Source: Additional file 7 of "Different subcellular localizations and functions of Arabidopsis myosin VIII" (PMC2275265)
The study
The authors express fluorescent fusions of truncated Arabidopsis myosin VIII proteins in plant cells to see where they localise, and combine them with membrane and endosome markers. The ATM1 construct, called IQ-tail, keeps the neck and tail but lacks the actin-binding motor head, so it was expected to compete with the normal myosin for its cellular targets.

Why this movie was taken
It is one of several time lapses pairing ATM1 with an endosomal marker. An abaxial leaf epidermal cell of Nicotiana benthamiana transiently expresses, after Agrobacterium infiltration, GFP-ATM1(IQ-tail) (green) and DsRed-FYVE (shown in magenta; colours inferred from the frames and a sister movie). FYVE binds phosphatidylinositol 3-phosphate, a lipid enriched in early endosomes. Single overlay panel, laser-scanning confocal; the two colours are acquired one after the other. One image every 1.3 s, 17 frames, about 21 s in all; played at 8 frames per second. No clock or scale bar.

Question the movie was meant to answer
How do FYVE-labelled organelles behave over time in a cell expressing truncated ATM1, and is their behaviour related to the ATM1 signal around them?

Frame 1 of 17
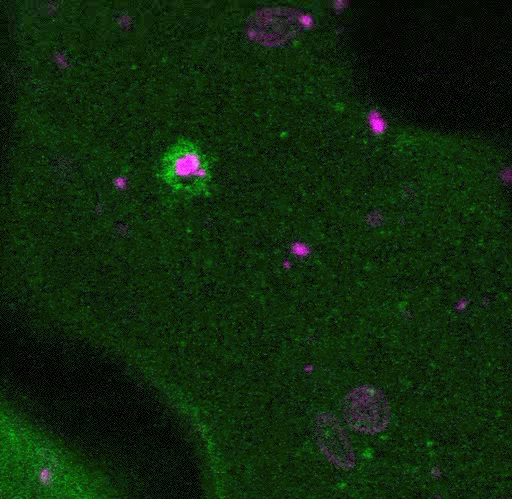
The cell is a leaf pavement cell, whose cytoplasm is a thin layer pressed against the wall by a large central vacuole. This view probably grazes that cortical layer. The unlit areas are probably untransformed neighbours or regions out of focus, and part of a brighter-expressing cell lies beyond one of them.

In plant cells, organelles generally stream along actin, driven mainly by myosin XI. Myosin VIII has been linked instead to the plasma membrane, plasmodesmata and endocytosis. IQ-tail ATM1 has no motor head, so it cannot walk on actin but may still occupy the native myosin's binding sites. FYVE marks membranes rich in PI3P, and the time lapse asks whether those endosomes move or stall according to the ATM1 around them.

At the start, ATM1 is mostly diffuse or finely grained, with a few small puncta, most of them without FYVE. The exception is one large, lobed FYVE body, possibly several clustered endosomes, sitting inside a ragged ATM1 shell. Other FYVE bodies, some also bright, lack such a shell, so the association is selective. The large, faint, round to oval bodies may be plastids seen by autofluorescence rather than endosomes. One frame cannot show whether the shell tethers the body or merely reflects cytoplasm pooled around it.

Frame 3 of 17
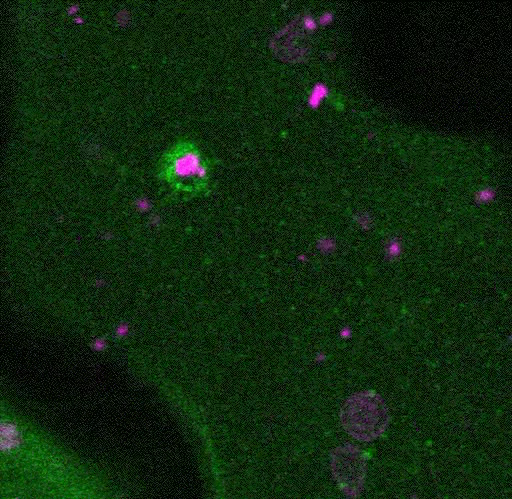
Over these 2.6 s the cell keeps transporting organelles, so truncated ATM1 has not shut down motility, but the shelled FYVE body does not join in. It holds its place and lobed outline, and its ATM1 shell persists, while many unshelled FYVE bodies shift or enter and leave the focal plane. A bright two-lobed one travels along the cell edge, turning as it goes, by more than a plastid's width. If this movie shares the magnification of its scale-barred sister movie, the plastids are about 3 µm across and the endosome averages about 1.6 µm/s. In this species organelles average about 1 µm/s on myosin XI, and one membrane compartment about 3 µm/s (PMC4591342). The probable plastids also drift and change outline.

Several small ATM1 puncta stay put, suggesting anchorage at the cell cortex, where this construct forms plasma-membrane clusters with little lateral movement (PMC8750215). The two-lobed body passes close to one without stopping or carrying it off, so proximity alone does not trap an endosome. A separate diffuse ATM1 patch trails it by about 1 µm; sequential channel acquisition can misplace ATM1 on fast bodies. The shell could be a tether, or could simply have gathered around an already stalled cluster.

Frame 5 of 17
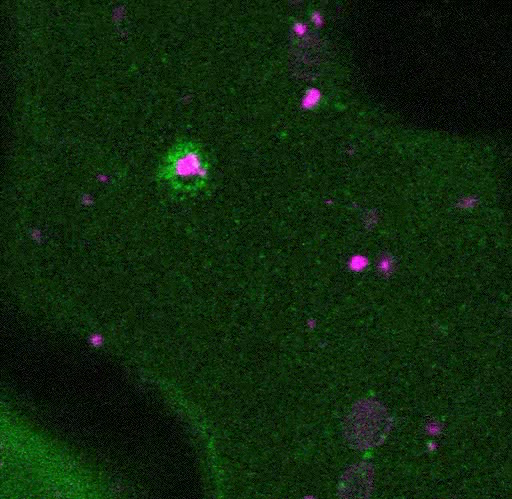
Endosome transport in this cell now looks stop-and-go, and stopping does not require an ATM1 shell. The two-lobed FYVE body that ran along the cell edge has nearly halted, pivoting back and forth. The diffuse ATM1 that trailed it overlaps it in the middle of this interval and then lies just beside it, shifting as it pivots, so this ATM1 may be on the endosome rather than at a fixed holding site. The fixed punctum it passed stays about 2 µm away. The body may be held at one point, or caught between actin tracks. Another unshelled body along the opposite edge barely moves.

Meanwhile, FYVE bodies mid-cell keep moving. Two neighbours shift in parallel by roughly 1 µm in the last 1.3 s (plastids taken as 3 µm, as in the scaled sister movie), as if sharing a cytoplasmic stream. One also brightens, more likely by entering focus than by gaining PI3P so quickly.

The shelled body still holds its place; its ATM1 rim flickers in detail but persists. ATM1 puncta beside the probable plastids stay put while the plastids drift, which supports cortical anchorage.

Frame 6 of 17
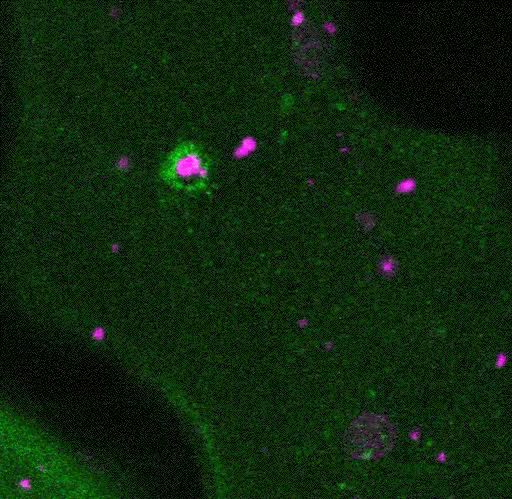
The endosome paused near the cell edge has probably been released and carried off fast. A matching two-lobed FYVE body now lies well into the cell, next to the shelled one. If it is the same body, it covered about 5 µm in 1.3 s (plastid taken as 3 µm), roughly 4 µm/s, plausible for myosin XI-driven transport. The diffuse ATM1 that lay beside it is gone from that spot, while the fixed ATM1 punctum nearby stayed, as did another near its likely route.

A small ATM1 ring has appeared about 1.5 µm from the vacated site, close to the likely route and without FYVE. It could be the endosome's own ATM1, imaged before it had run far and so displaced by sequential acquisition; a vesicle of another type entering focus is also possible.

The mid-cell pair has split: the fainter body holds still while its brighter partner is gone, perhaps to a spot nearer the cell edge, though another vanished body could equally account for the one seen there. My shared stream was therefore brief at best; neighbouring endosomes can be moved independently.

The shelled body remains fixed despite traffic nearby, so its immobility is local, though whether the shell causes it is still open.

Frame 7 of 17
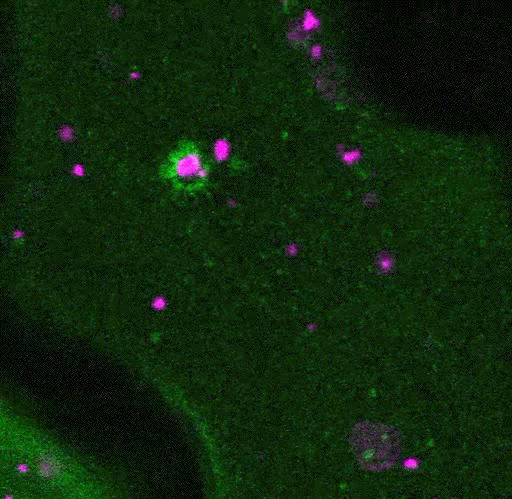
The fast two-lobed endosome has probably slowed beside the shelled body. A more compact, upright FYVE body now sits close to the ATM1 rim, about 1.5 µm from the earlier position, or roughly 1.2 µm/s against the earlier 4 (plastid taken as 3 µm). Whether the rim retains it or its actin track turns there is open.

The body that lingered at the opposite cell edge has left its place, and a similar one lies about 4 µm away, so long pauses are probably reversible.

Diffuse ATM1 patches now lie 1–2 µm from three FYVE bodies that have moved: this slowed endosome, another bright one that has probably come about 4 µm, and the one from the opposite edge. With sequential imaging, these may be ATM1 carried on the moving membranes. The ring of the previous image has vanished, as expected if it too was ATM1 on a moving endosome rather than material left at a site. Nearby cytoplasm could also explain the patches.

Several ATM1 puncta and the shelled body have not moved, even as plastids shift, which still fits cortical anchorage.

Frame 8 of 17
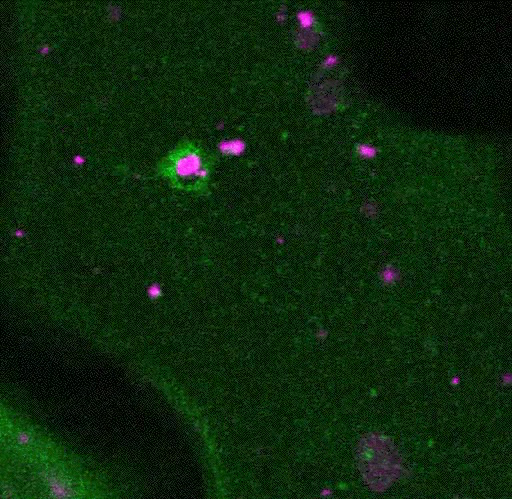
Several mobile FYVE endosomes probably carry truncated ATM1 themselves, and carrying it does not stop them. The two-lobed body beside the shelled one has slowed to about 0.5 µm/s (plastid taken as 3 µm) and swung from upright to lying along the cell surface. The diffuse ATM1 patch formerly about 1.3 µm from it has nearly vanished, and ATM1 now overlaps the body. Two other bright FYVE bodies, moving at roughly 0.7–0.8 µm/s, show the same change, one almost completely and the other with its ATM1 still about 0.6 µm behind. Separation that shrinks as endosomes slow fits ATM1 on moving membranes, displaced by sequential imaging.

"Unshelled" therefore need not mean ATM1-free. Two kinds of ATM1 can now be told apart: transient patches near moving endosomes, each gone from its place by the next image, and fixed puncta such as the one near the cell edge, which has held its position since the start.

The shelled body stays fixed with its broader halo, so any tethering would need more than ATM1 presence. Several ATM1 puncta also hold still as the large plastid shifts, again consistent with cortical anchorage.

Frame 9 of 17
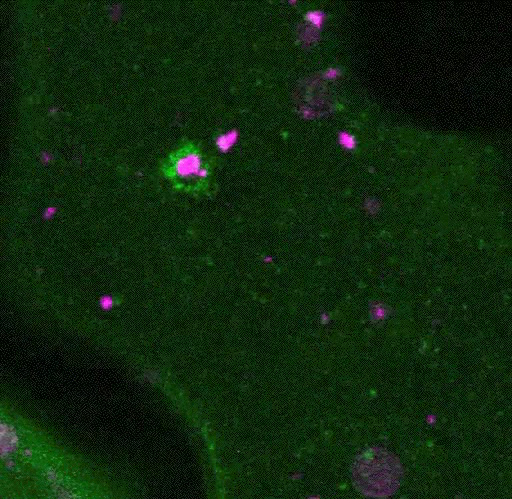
The endosome near the opposite cell edge has probably broken into a fast run, and it tests the idea that moving endosomes carry truncated ATM1. At about 0.7 µm/s its ATM1 overlapped it. If the matching FYVE body is the same one, it has now moved about 3 µm, or 2.4 µm/s (plastid taken as 3 µm), and a faint ATM1 patch lies about 0.7 µm behind it. A slower bright endosome, at about 1.1 µm/s, has ATM1 overlapping its trailing side instead. An offset that reopens with speed fits carried ATM1 displaced by sequential imaging, though a wake of dragged cytoplasm could look similar.

The two-lobed endosome still swivels beside the shelled body at only about 0.5 µm/s, with ATM1 overlapping it, as if held at one point or where actin tracks meet. It stays outside the ATM1 halo, so capture by the shell is not shown.

The shelled body, its small FYVE side lobe and several cortical ATM1 puncta remain fixed while the large plastid shifts and rounds up.

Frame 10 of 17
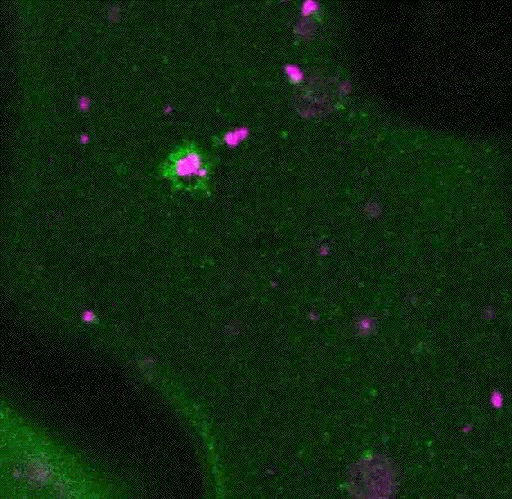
The cell still moves endosomes independently: one that had been creeping has probably made a fast run past a plastid while the shelled FYVE body stays put. If the similarly shaped body beyond that plastid is the same one, it covered about 5.5 µm, or 4 µm/s (plastid taken as 3 µm). ATM1 overlaps its trailing side instead of lagging far behind, so it may already have slowed by the time it was imaged. Meanwhile the endosome near the opposite edge has slowed from 2.4 to about 1.1 µm/s, and ATM1 now overlaps its trailing side, as expected of carried ATM1.

The two-lobed endosome fits less well. It stretches out and edges away from the shell at only about 0.5 µm/s, yet an ATM1 patch lies some 1.3 µm behind it, behind even its previous position. Channel delay during a steady drift cannot explain that, so offset cannot be read simply from speed: it may have swung back and forth, or the patch may be separate ATM1 near the shell.

One ATM1 punctum stays fixed while the large plastid slides past it, again supporting cortical anchorage.

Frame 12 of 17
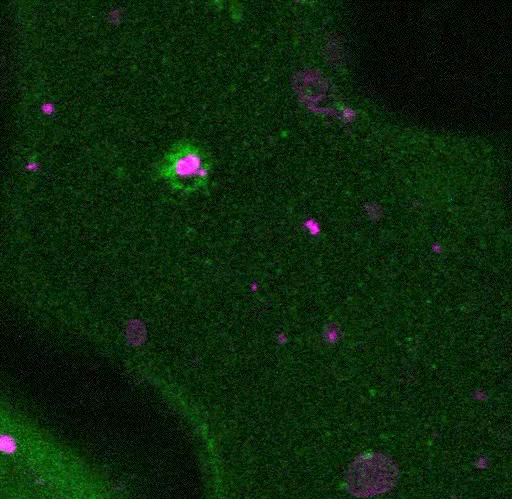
The site beside the shelled FYVE body has let its visitor go: the two-lobed endosome left within 1.3 s, while the shelled body, its side lobe and its ATM1 halo stayed. The shell therefore did not durably capture a close neighbour. Two bright FYVE bodies were next seen farther along the cell edge, then left view, and their identities are uncertain.

ATM1 patches lay roughly 1.3 and 2.3 µm behind them (plastid taken as 3 µm). ATM1 without FYVE remained near their exit route, consistent with carried ATM1 imaged before the endosomes moved on, or with ATM1 left in their wake.

Mid-cell, three faint FYVE bodies appear to shift together, then partly reverse, perhaps on a shared cytoplasmic stream. Cortical ATM1 puncta do not follow.

One supposed plastid now shows a hollow outline and a tail. A FYVE spot that had been riding on its margin now lies at the tail's tip, and the tail crosses a long-standing fixed ATM1 punctum, perhaps by chance. The tail could be a stromule, which Agrobacterium infiltration can make far more frequent in this tissue (PMC4062310). Stromules usually lack chlorophyll, though, so my autofluorescence reading is weaker here; it could be a FYVE-labelled membrane compartment.

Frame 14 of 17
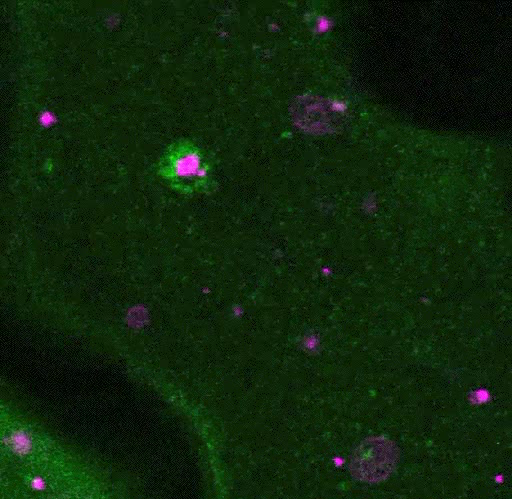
The tailed compartment is changing shape while keeping its FYVE spot. The tail shortens, then the body swings over, leaving an oval with the spot at its margin. The spot shifts by under 1 µm (plastid taken as 3 µm) and comes to overlap ATM1, but this ATM1 is the fixed punctum that was there before the compartment arrived. The cortex could be holding the membrane at that point, or the spot may simply be drifting over it.

The brighter-expressing cell also keeps moving endosomes: one probably runs about 2.6 µm, at 2 µm/s, with an ATM1 patch on its route. It then either slows to about 0.5 µm/s or turns back, since two bodies could be its continuation. Stronger ATM1 expression, if brightness reflects it, has not stopped transport.

An endosome entering along the cell edge has ATM1 about 1 µm behind it, as expected of carried ATM1 at roughly 1.6 µm/s.

The mid-cell trio separates, weakening my shared-stream idea. The shelled body holds its place. The large plastid slides beneath a stationary ATM1 spot, which passes from its rim to its interior, again favouring cortical anchorage.

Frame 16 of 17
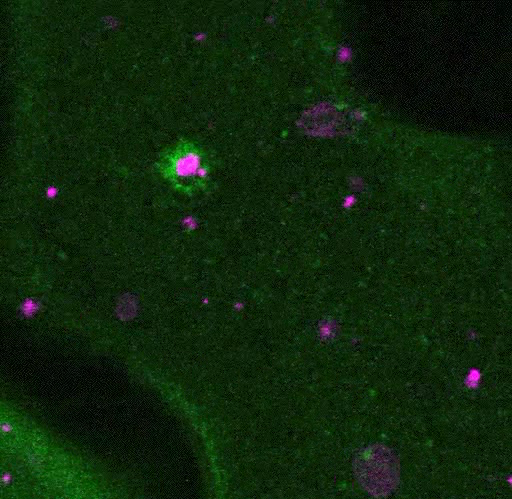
Endosome transport remains fast around the stationary shelled body, and one probable run gives good support for carried ATM1. A bright FYVE body with a smaller companion appears near the cell edge, then the two apparently separate. If either became the FYVE body now farther along that side, it covered about 7–8 µm in 1.3 s, or 5.5–6 µm/s (plastid taken as 3 µm), fast but within the range reported for myosin XI-driven membranes in this species (PMC4591342). A faint ATM1 patch, absent before, lies almost midway along this route, where a carried signal would fall if imaged about half an interval earlier. Their identities remain uncertain.

The FYVE spot and the once-tailed compartment drift together, the spot by roughly 1.4 µm, while the ATM1 punctum stays where it and the spot had overlapped. The spot therefore seems attached to this membrane, or carried in the same stream, but the ATM1 punctum did not hold them.

The large plastid slides on beneath its fixed ATM1 spot, again favouring cortical anchorage.

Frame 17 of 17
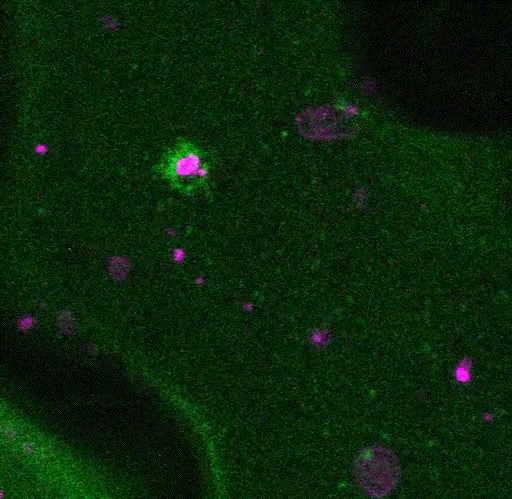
The cell ends the movie still moving endosomes independently around the fixed shelled body, so neither truncated ATM1 in the cell nor the shell has halted traffic. The endosome below the shell probably ran about 2.2 µm (1.7 µm/s, plastid taken as 3 µm). The faint ATM1 near its starting place is one of the fixed cortical puncta, present there from the beginning, so it is neither carried by this endosome nor left by it. After a probable run along the cell edge at about 2.3 µm/s, a new ATM1 patch lies behind even the starting point, where simple channel delay would not put it. Carried ATM1 therefore remains likely only for some endosomes.

Elsewhere a two-lobed FYVE body nearly reverses, its dim lobe moving to the bright lobe's other side. Two linked endosomes may be pivoting, or one passing the other.

The once-tailed compartment and its FYVE spot shift back together by about half a micrometre, so the spot behaves as part of, or attached to, that membrane. Cortical ATM1 puncta stay put. The movie supports selective association with ATM1, but not the shell as the cause of immobility.

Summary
This epidermal cell transports organelles through a thin cortical cytoplasm, and FYVE endosomes keep moving, unevenly, throughout the roughly 21 s. Plant organelles generally stream on actin, driven mainly by myosin XI. Headless ATM1 cannot walk on actin, but may occupy myosin VIII's binding sites.

From 0 s, one large lobed FYVE body sits inside an ATM1 shell; body, side lobe and shell stay put to the end. Around it, endosomes pause, pivot and run independently. A two-lobed endosome probably pauses at the cell edge (5.2 s), runs about 5 µm (by 6.5 s), lingers beside the shell (7.8–11.7 s), then departs (by 13 s). Another probably runs past a plastid by 11.7 s. Run speeds of roughly 2–6 µm/s assume the magnification of the scale-barred sister movies, which makes the plastids about 3 µm, and correct matching between frames. Small ATM1 puncta stay fixed while probable plastids drift past. From about 13 s, one supposed plastid shows a tail ending at a FYVE spot, then becomes oval again.

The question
The movie answers partly. FYVE organelles behave in two ways: most pause and run, while the one with a prominent ATM1 shell is immobile (frames 1–17). That correlation rests on one body, and the shell could tether it or gather around an already stalled cluster. Shell-free endosomes also pause (frame 5), and a close neighbour was not durably captured (frames 7–12). ATM1 probably accompanies some mobile endosomes, overlapping them when slow and trailing when fast (frames 3–9, 16). Most of these patches last a single image, unlike the fixed puncta. In a sister movie of the same pair, the authors explain such separation by the delay between lasers. Frames 10 and 17 fit less well. The authors describe a different pattern for another endosome marker, ARA6, in a further movie: all organelles doubly labelled with ATM1 are motionless. Association with ATM1 may thus have different consequences for different endosomes. Without a FYVE-labelled cell lacking the construct, this movie cannot show whether ATM1 alters endosome motility.

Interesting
1. Several ATM1 puncta keep their positions to within about 0.1 µm while a large plastid slides past (frames 1–17). They are probably plasma-membrane clusters: elsewhere this construct lies at the membrane with very little lateral movement and partly colocalises with remorin 6.6 (PMC8750215). The identity of these particular puncta is not shown. Plasma-membrane and ER markers, photobleaching, and actin or microtubule depolymerisation would test what holds them and whether ATM1 exchanges.

2. The shelled FYVE body sits off-centre, with a small gap lacking both signals beneath it (frames 1, 6, 9, 12, 17). An unlabelled compartment or aggregate may share the shell. The gap recurs, but this interpretation is weak. Z-stacks, electron microscopy, a PI3P-binding-dead FYVE control and expression without ATM1 could separate clustered endosomes from an overexpression artefact.

3. The tailed compartment keeps a FYVE spot at its margin or tail tip as it drifts and changes shape (frames 7–17), so the two are probably attached, or at least carried together. The spot overlaps a fixed ATM1 punctum only briefly (frame 14), and both then move past it, so tethering by ATM1 is not supported. The tail may be a stromule; confidence is low. Chlorophyll and stroma markers, faster simultaneous imaging and actin or PI3-kinase inhibitors would discriminate.

